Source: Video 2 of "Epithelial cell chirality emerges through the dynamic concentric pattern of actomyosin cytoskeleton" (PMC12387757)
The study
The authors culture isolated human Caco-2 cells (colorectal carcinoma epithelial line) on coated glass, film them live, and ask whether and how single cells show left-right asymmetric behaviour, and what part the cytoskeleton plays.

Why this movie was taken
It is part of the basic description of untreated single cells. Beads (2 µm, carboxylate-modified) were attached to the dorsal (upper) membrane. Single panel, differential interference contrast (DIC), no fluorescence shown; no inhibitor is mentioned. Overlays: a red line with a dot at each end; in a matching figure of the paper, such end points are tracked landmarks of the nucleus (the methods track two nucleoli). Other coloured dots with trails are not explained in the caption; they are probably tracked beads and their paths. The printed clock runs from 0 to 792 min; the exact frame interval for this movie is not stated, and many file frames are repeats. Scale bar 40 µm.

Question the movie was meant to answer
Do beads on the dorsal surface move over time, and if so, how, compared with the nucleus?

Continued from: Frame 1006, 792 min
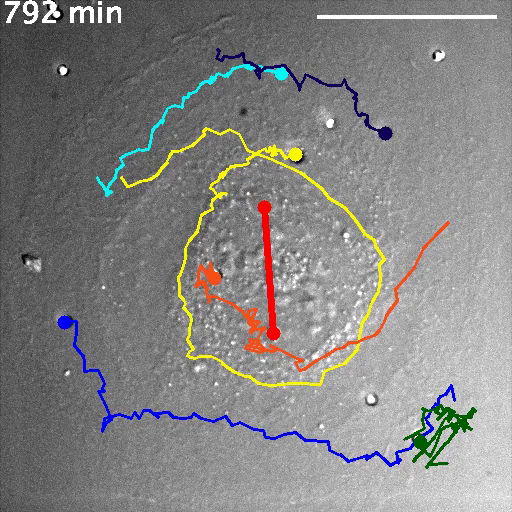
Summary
An isolated Caco-2 cell turned its nucleus and carried its dorsal surface clockwise in this view for 13 h. In spread cells generally, actin assembles near the edge and flows inward, helped to varying degrees by myosin II. Such a flow with a sideways bias would explain both movements, but DIC shows neither protein.

Until about 168 min the nucleus turned roughly 20° per 12 min, and its granular collar largely followed. The first dorsal bead moved along the margin, then spiralled inward from about 120 min and orbited just outside the collar from 168 min. From 264 min a third bead spiralled in from another sector.

The cell then spread. In one sector the margin went from about 40 to just over 50 µm from the nuclear centre by 384 min, and beads resting beyond it began to move as it reached them (about 324 to 480 min). The granular collar widened from about 20 to 25 µm or more, and fine granules spread beyond 30 µm. The nucleus slowed to 7-10° per 12 min by 384 min and about 3° by the end, and from about 456 min some surface beads outran it. By 792 min the nucleus had made about 1.8 turns and the first bead about 1.2.

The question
The beads do move. Most circle the nucleus clockwise, the way it turns itself, often with an inward component (108, 240, 552 and 792 min). They are not locked to it: the first bead lagged early, nearly kept pace at 168-240 min and led at about 456-552 min. One bead mainly jittered and sometimes reversed. Particles that stay fixed outside the cell rule out stage drift.

The movie answers clearly that bead and nuclear movement share a direction without rigid coupling, but for this cell only. The bead-surface link is only partly established: several late beads seem to have been picked up from the glass, and DIC does not show whether each lay above or below the thin sheet, stayed bound or was taken up. The movie does not test the mechanism. An untreated cell in the paper's Video 1 also turns its nucleus clockwise, but two cells do not establish a shared handedness.

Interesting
1. The nucleus slowed about sixfold as the cell spread, while parts of the surface kept moving. It may have lost torque or coupling, or met more resistance. Spreading alone may not be enough: the Video 1 cell enlarged by roughly 60% over 7 h without slowing. The slowing is certain, the cause open. Test: image actin and nucleus together, and disrupt LINC complexes, which join the cytoskeleton to the nuclear envelope.

2. The nuclear landmarks drew together from about 23 to 16 µm by 240 min, then separated to about 28 µm by 552 min. The nucleus may have tilted, then flattened as the cell spread; in mesenchymal stem cells nuclear and cell areas rise together (PMC4177564). Nucleoli moving within it, or a tracking change, are alternatives. I am moderately sure of the change and unsure of the cause. Test: confocal volumes with labelled chromatin and nucleoli.

3. Resting beads started to move as the margin reached them, one then taking nearly the first bead's early course about 6.5 h later. The advancing edge probably couples beads to a flow whose direction persists in that sector. In fibroblasts, beads attached at the lamellipodial edge are carried rearward mainly by actin turnover, with only a small effect of blocking myosin II (PMC5299216). I am fairly confident of the timing, less so of the persistence. Test: place bound beads at the margin, with labelled actin, and block actin assembly or myosin separately.

